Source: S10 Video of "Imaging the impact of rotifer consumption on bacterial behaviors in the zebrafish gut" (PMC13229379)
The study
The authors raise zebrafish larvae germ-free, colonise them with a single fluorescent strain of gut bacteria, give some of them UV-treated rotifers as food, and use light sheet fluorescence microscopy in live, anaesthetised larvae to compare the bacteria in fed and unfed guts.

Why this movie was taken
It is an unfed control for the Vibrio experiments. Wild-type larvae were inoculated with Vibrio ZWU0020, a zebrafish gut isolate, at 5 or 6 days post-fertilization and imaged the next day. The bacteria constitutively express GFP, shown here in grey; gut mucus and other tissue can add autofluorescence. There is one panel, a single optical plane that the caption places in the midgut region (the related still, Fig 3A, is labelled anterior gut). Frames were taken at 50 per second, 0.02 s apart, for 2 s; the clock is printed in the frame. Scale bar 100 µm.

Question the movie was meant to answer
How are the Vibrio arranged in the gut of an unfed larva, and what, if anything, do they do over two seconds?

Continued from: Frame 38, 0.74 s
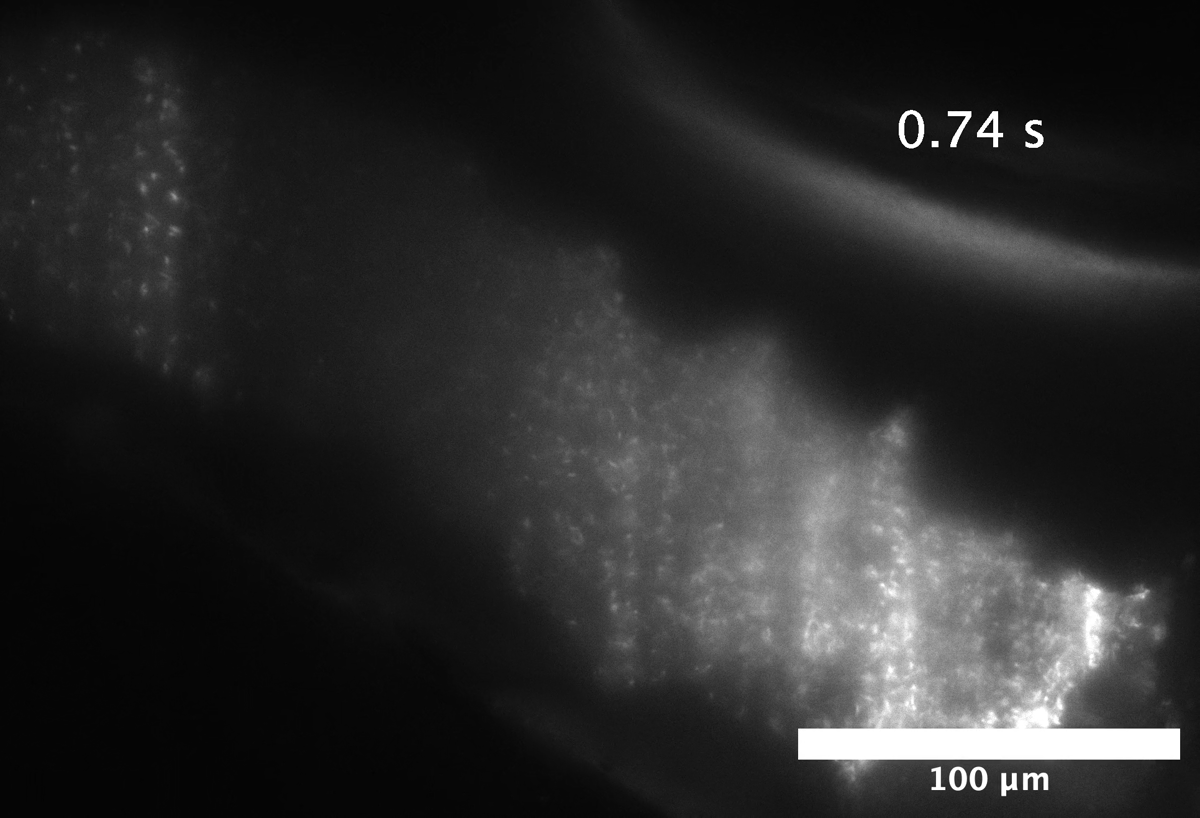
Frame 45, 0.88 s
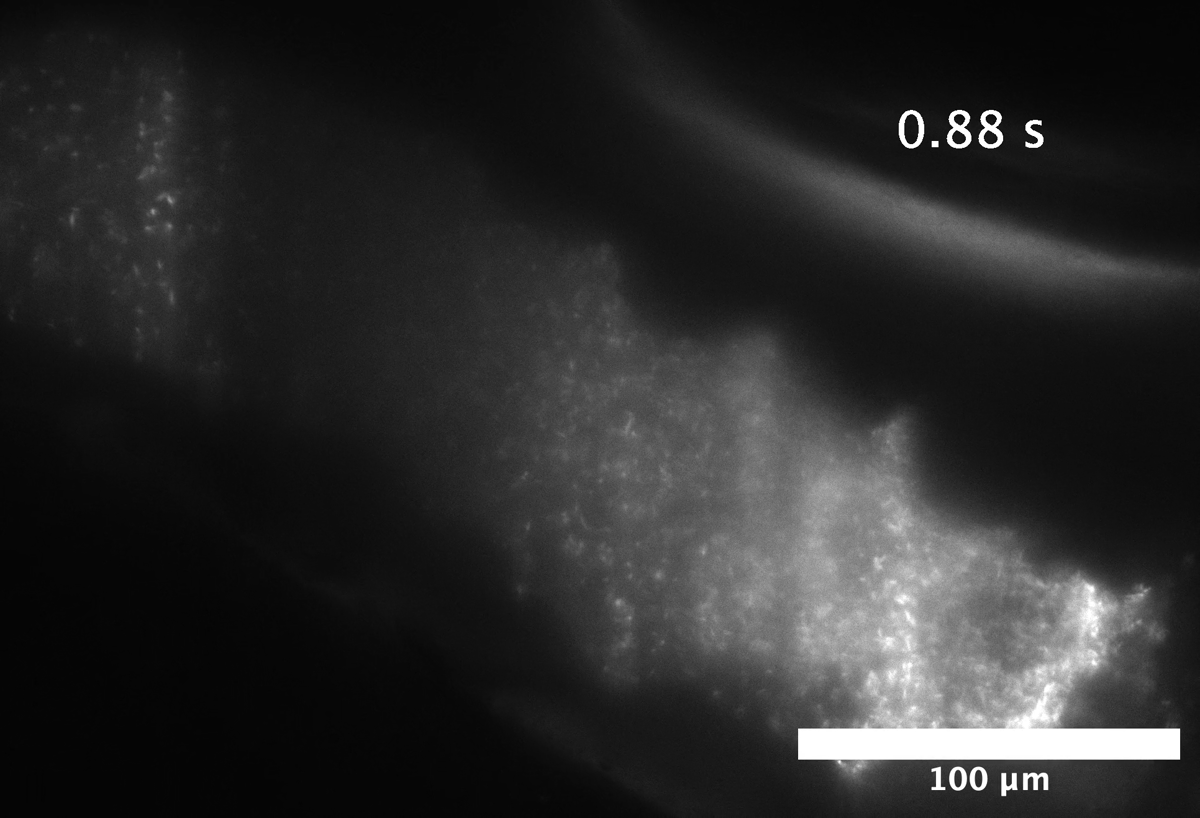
The Vibrio keep swimming in place, and the recesses between epithelial folds seem open to them, as reported for this strain before (PMC7112236). A bright spot near the tip of the pointed recess lasts for the first few hundredths of a second, then dims and disperses while the recess keeps its outline. Cells there were probably free to swim out or leave the focal plane, not fixed to the wall.

At the far recess, the rim tightens into a continuous line, then broadens and dims within about 0.06 s. The speed at which the cell pattern has changed so far fits swimmers of roughly 50 µm/s, enough to cover about 3 µm in that time, so motility alone could redistribute cells along the boundary; a slight shift in depth remains possible.

The dim pocket now looks rounder, with cells crowded around most of its edge, as they would be around the tip of a fold. In the sparse region, the sharp steady speck is still in place at 0.86 s, having moved little more than a micrometre in 0.4 s, while other cells rearrange around it without shared drift. The gut shows no contraction.

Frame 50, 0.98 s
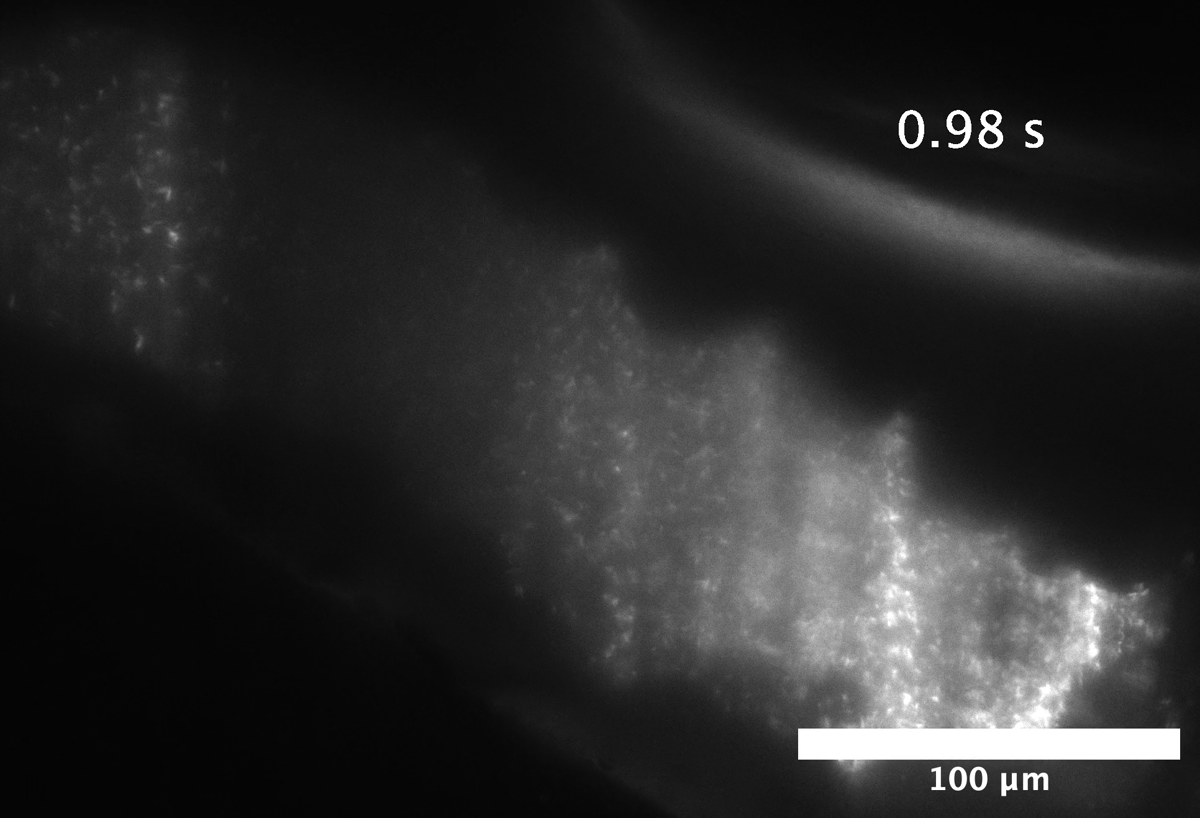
The Vibrio keep swimming and mixing in place, and some pass over the dim pocket at the crowded end without filling it. Specks show inside it by 0.94 s, yet its centre stays at the same spot and, by 0.96–0.98 s, is as dark relative to its surroundings as at any time so far. Swimmers at tens of micrometres per second would fill a chance gap quickly, so its persistence fits something fixed there, such as the out-of-focus fold tip, with cells crossing in front of it. Another dim notch becomes clearer along the opposite margin of the lumen.

Below the pointed recess, cells stand out as a brighter column extending toward its tip. The column's individual rods change from frame to frame but its straight edges do not, so stronger local illumination is more likely than bacteria lining up.

In the sparse region, a bright speck stays within a few micrometres of one spot by the lumen's margin from about 0.90 s. It may be a slow or attached cell, or successive cells. The gut wall shows no contraction.

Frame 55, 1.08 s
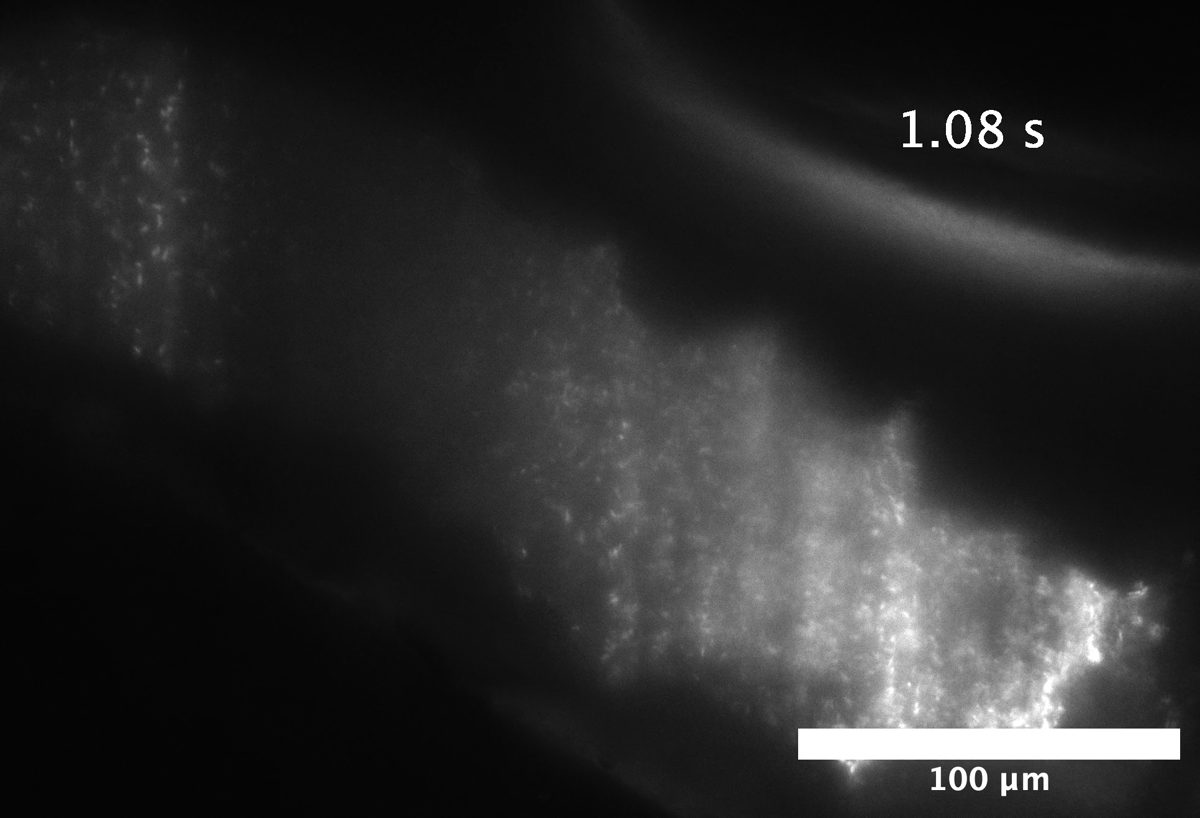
The Vibrio keep swimming in place, and their crowding changes locally faster than the population as a whole. Below the pointed recess, the dense column of bright rods at 0.98 s thins within about 0.04 s, leaving a small knot at the recess's neck that stays bright to 1.08 s. Because the column's straight edges stay put, the light there is probably steady while cells leave it or move out of the plane. The knot may be slower cells or replacements. The far rim has become broader and less bright by 1.08 s.

The dim pocket does not close. Its outline wavers, but it is still near the same place about half a second after I first noted it. It is only some 10–15 µm across, so swimmers at about 50 µm/s could cross it in 0.2–0.3 s; a fold just out of focus explains its persistence better than a chance gap.

The host is not perfectly still. The gut outline, the host band and the tissue on the far side of the gut have crept the same way by about 1 µm since 0.80 s, and about 2 µm since the start. Because both sides of the gut move together, this looks like a small shift of the larva, not a contraction. It is far too slow to account for the cells' motion.

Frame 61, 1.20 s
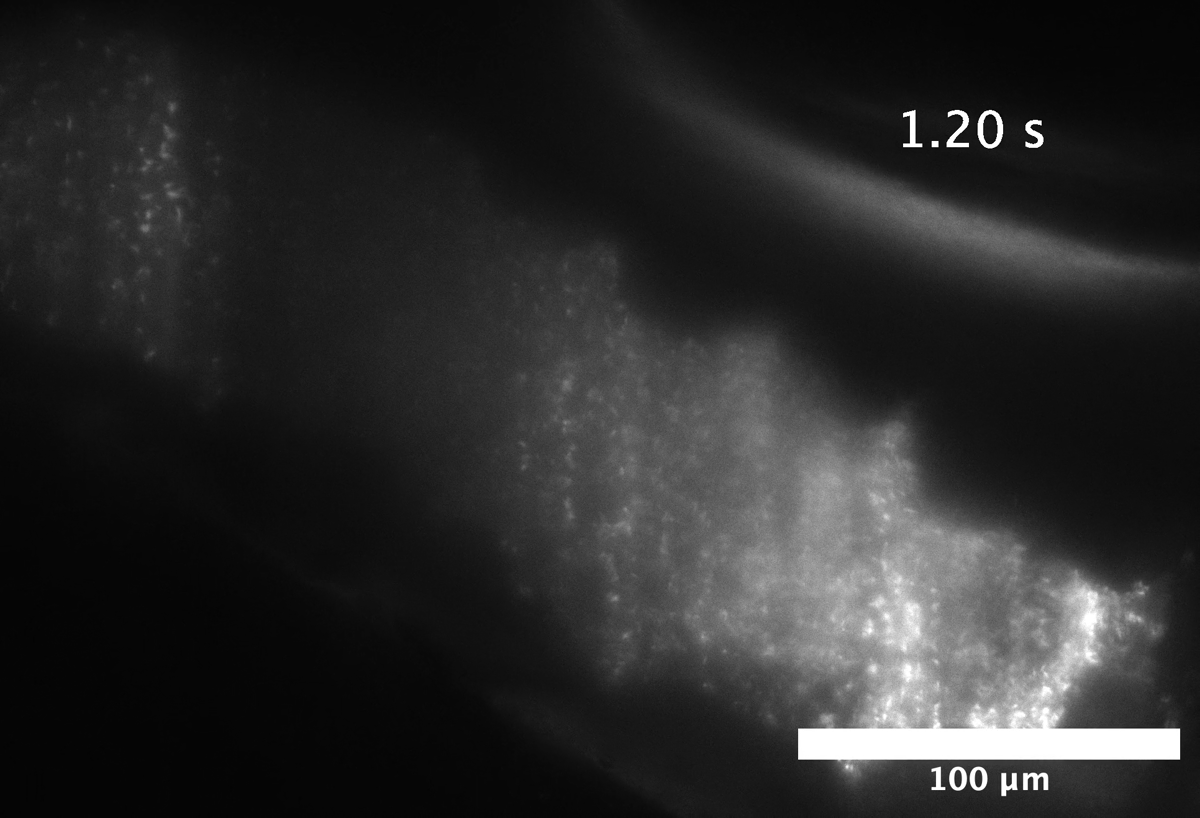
The Vibrio keep swimming in place, and cells along the far rim regroup. The broad, dim rim at 1.08 s becomes narrower, brighter and more uneven by 1.20 s, while separate specks appear on its lumen side and encroach on the dim pocket. Cells arriving at some stretches of the boundary and leaving others would do this, though movement through the plane could look the same. The pocket's edge on that side is therefore open to bacteria, while its darker core persists, as over a fold tip lying just out of focus.

At the recess's neck, the bright knot breaks into changing specks over a few hundredths of a second, which favours passing swimmers over attached cells. Nearer the dim middle stretch, a file of specks becomes more conspicuous by 1.20 s. It is straight and parallel to the other bright stripes, so uneven illumination probably picks out cells there.

The projection beyond the rim keeps its shape and shifts with the gut outline and host band by a few tenths of a micrometre. It therefore behaves as part of the wall or as something stuck to it. There is still no sign of contraction.

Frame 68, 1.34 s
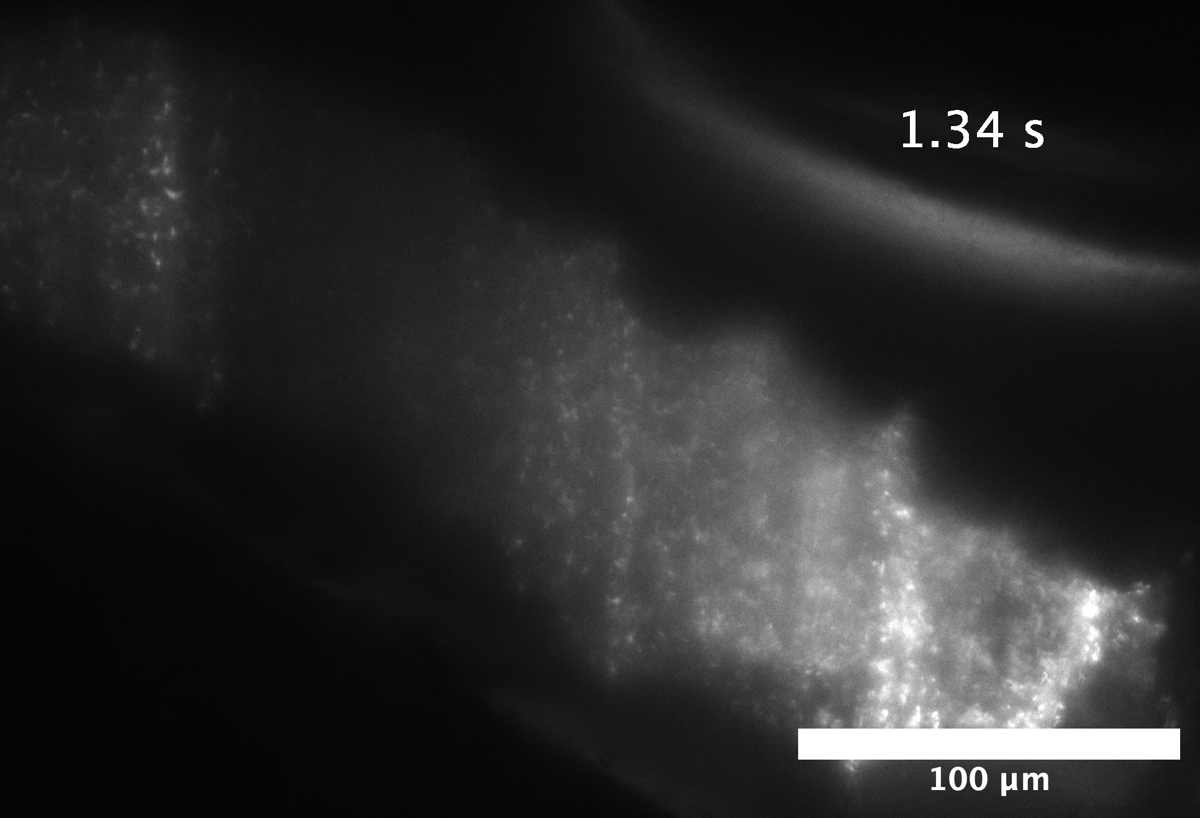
The Vibrio keep swimming without net transport, and bright groupings form and dissolve within the same lit strips. The file of specks near the dim middle stretch, conspicuous at 1.20 s, has loosened into scattered cells by 1.34 s, while specks stand out along a parallel strip beside it. This turnover again fits separate swimmers passing through uneven light, not a chain of joined cells.

At the neck of the pointed recess, bright specks gather against the wall from about 1.30 s and remain at 1.34 s, close to where the earlier knot broke up. Recurrence at a corner of the wall could mean that swimmers briefly slow or turn there, but the corner also lies in a bright strip, so any cell passing it would stand out.

The dim pocket's core persists while its edges shift, as a fold tip just out of focus would allow. The slow creep of the tissue has nearly stopped: the projection beyond the rim, the gut outline and the host band move only a tenth or two of a micrometre, and the anaesthetised gut still shows no contraction.

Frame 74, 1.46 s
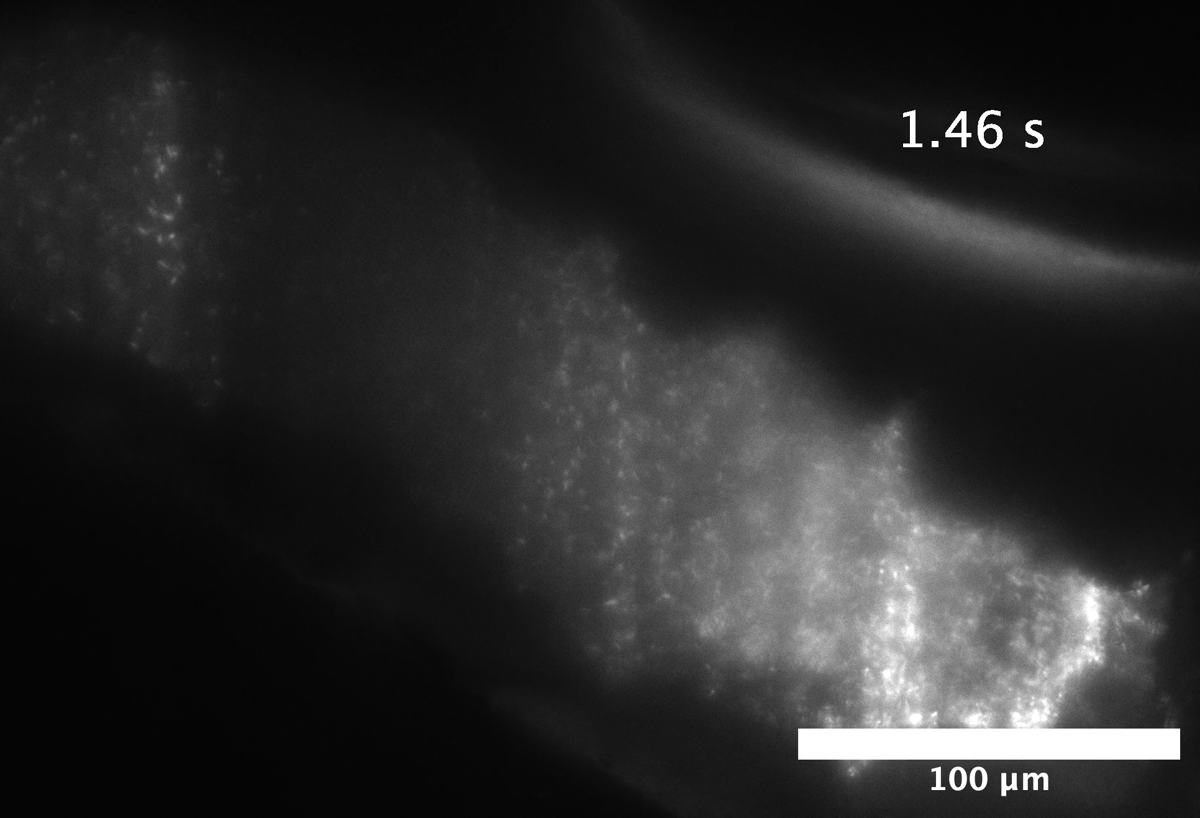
The Vibrio keep swimming in place, and some now cross the dim pocket at the crowded end. Its core is dark at 1.40 s, and by 1.44–1.46 s specks ring it and sit within its former outline. Cells moving in from the edge would do this within a few hundredths of a second at ordinary swimming speeds. The core itself stays about a quarter dimmer than its surroundings throughout, so the specks do not fill it. Cells passing in front of a fold tip just out of focus would look like this, and a plain shadow, which should dim any cell there, fits less well.

The specks against the wall at the neck of the pointed recess last until about 1.38 s, then thin out by 1.42 s. Cells there are again transient, so any slowing at that corner is brief.

In the sparse region, short rods, some apparently curved or paired, replace the earlier arrangement. The gut outline and host band hold still, with no contraction or shared drift.

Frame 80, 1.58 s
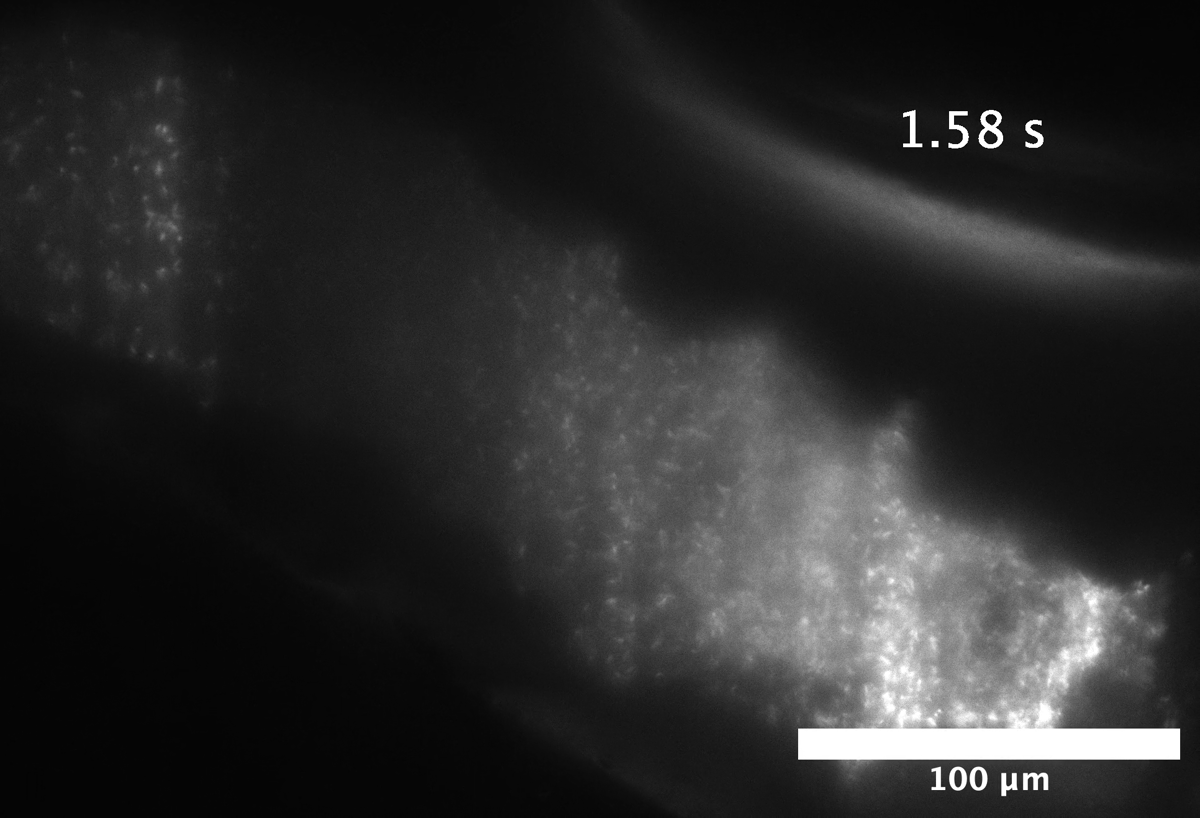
The Vibrio keep swimming in place, and for a moment some seem to crowd together just outside the focal plane. In the hazy part of the lumen beside the bright column, a soft patch roughly 10 µm across appears by about 1.50 s, is clearest at 1.52–1.54 s and has largely faded by 1.58 s. No sharp rods are resolved in it, so it is probably several out-of-focus cells overlapping by chance. A small aggregate drifting past in depth could look similar, but a lasting clump would have to move away quickly.

The far rim tightens to one of its narrowest, brightest lines around 1.50–1.52 s, then loosens and dims by 1.58 s, another quick exchange of cells along the boundary. The dim pocket's edge is less distinct around 1.52 s, then its core is dark and compact again at the same place by 1.58 s, which fits a fold tip with cells passing in front of it better than a chance gap.

In the sparse region, bright cells reshuffle into a loose ring within a lit strip. The projection beyond the rim and the gut outline hold still, with no contraction or shared drift.

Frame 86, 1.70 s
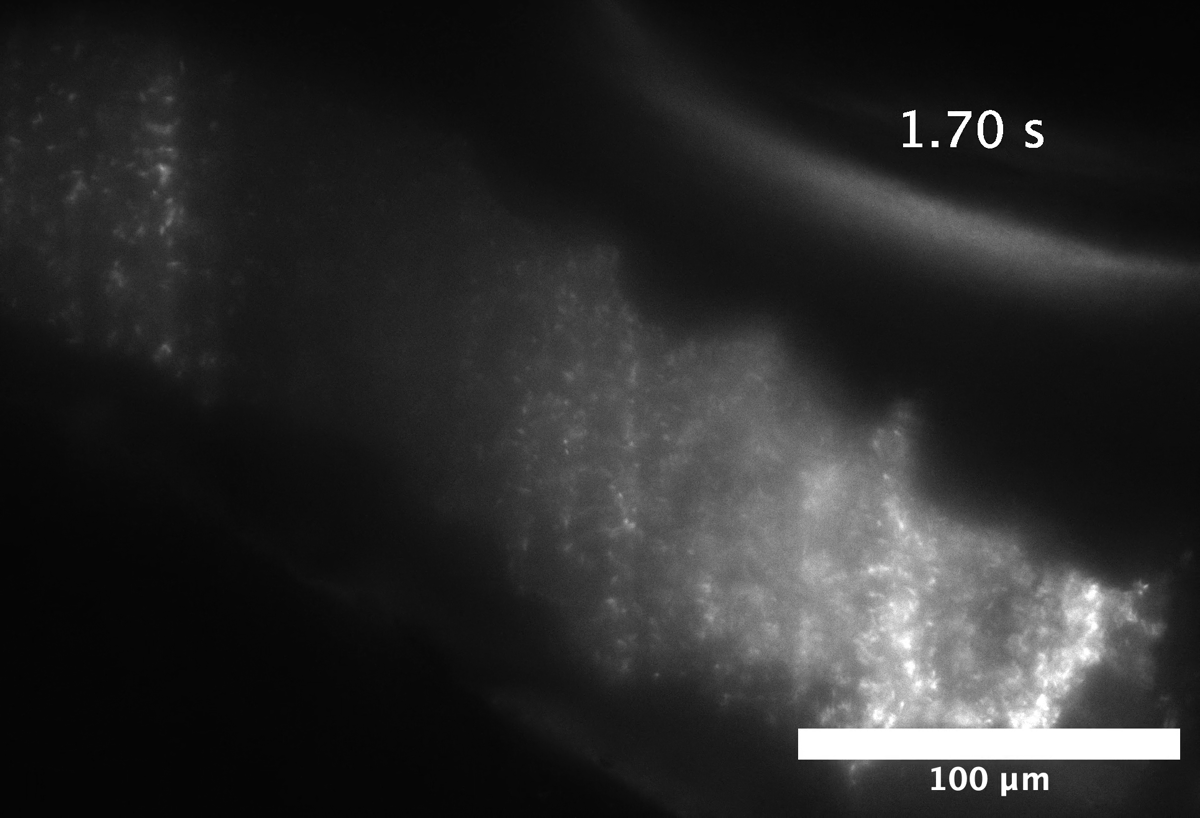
The Vibrio keep swimming in place, and the hazy crowd beside the bright column brightens in more than one place. The soft patch that had nearly faded at 1.58 s is still faintly visible at its old site around 1.62 s. By 1.70 s the strongest patch is a different one, some 20 µm farther along the same lit stripe, toward the folded wall, and again without resolved rods. Patches that come up at separate sites within one stripe are better explained by out-of-focus swimmers crowding by chance in stronger light than by a single aggregate lingering out of focus.

Inside the pointed recess, a few specks outline a small dimmer centre by 1.66–1.70 s, probably cells passing along its walls. The dim pocket is sharpest around 1.60–1.62 s, then softens while staying near the same spot, as before.

In the sparse region, the loose ring has dispersed into short rods along the same lit strip. The gut outline and host band show no contraction or shared drift.

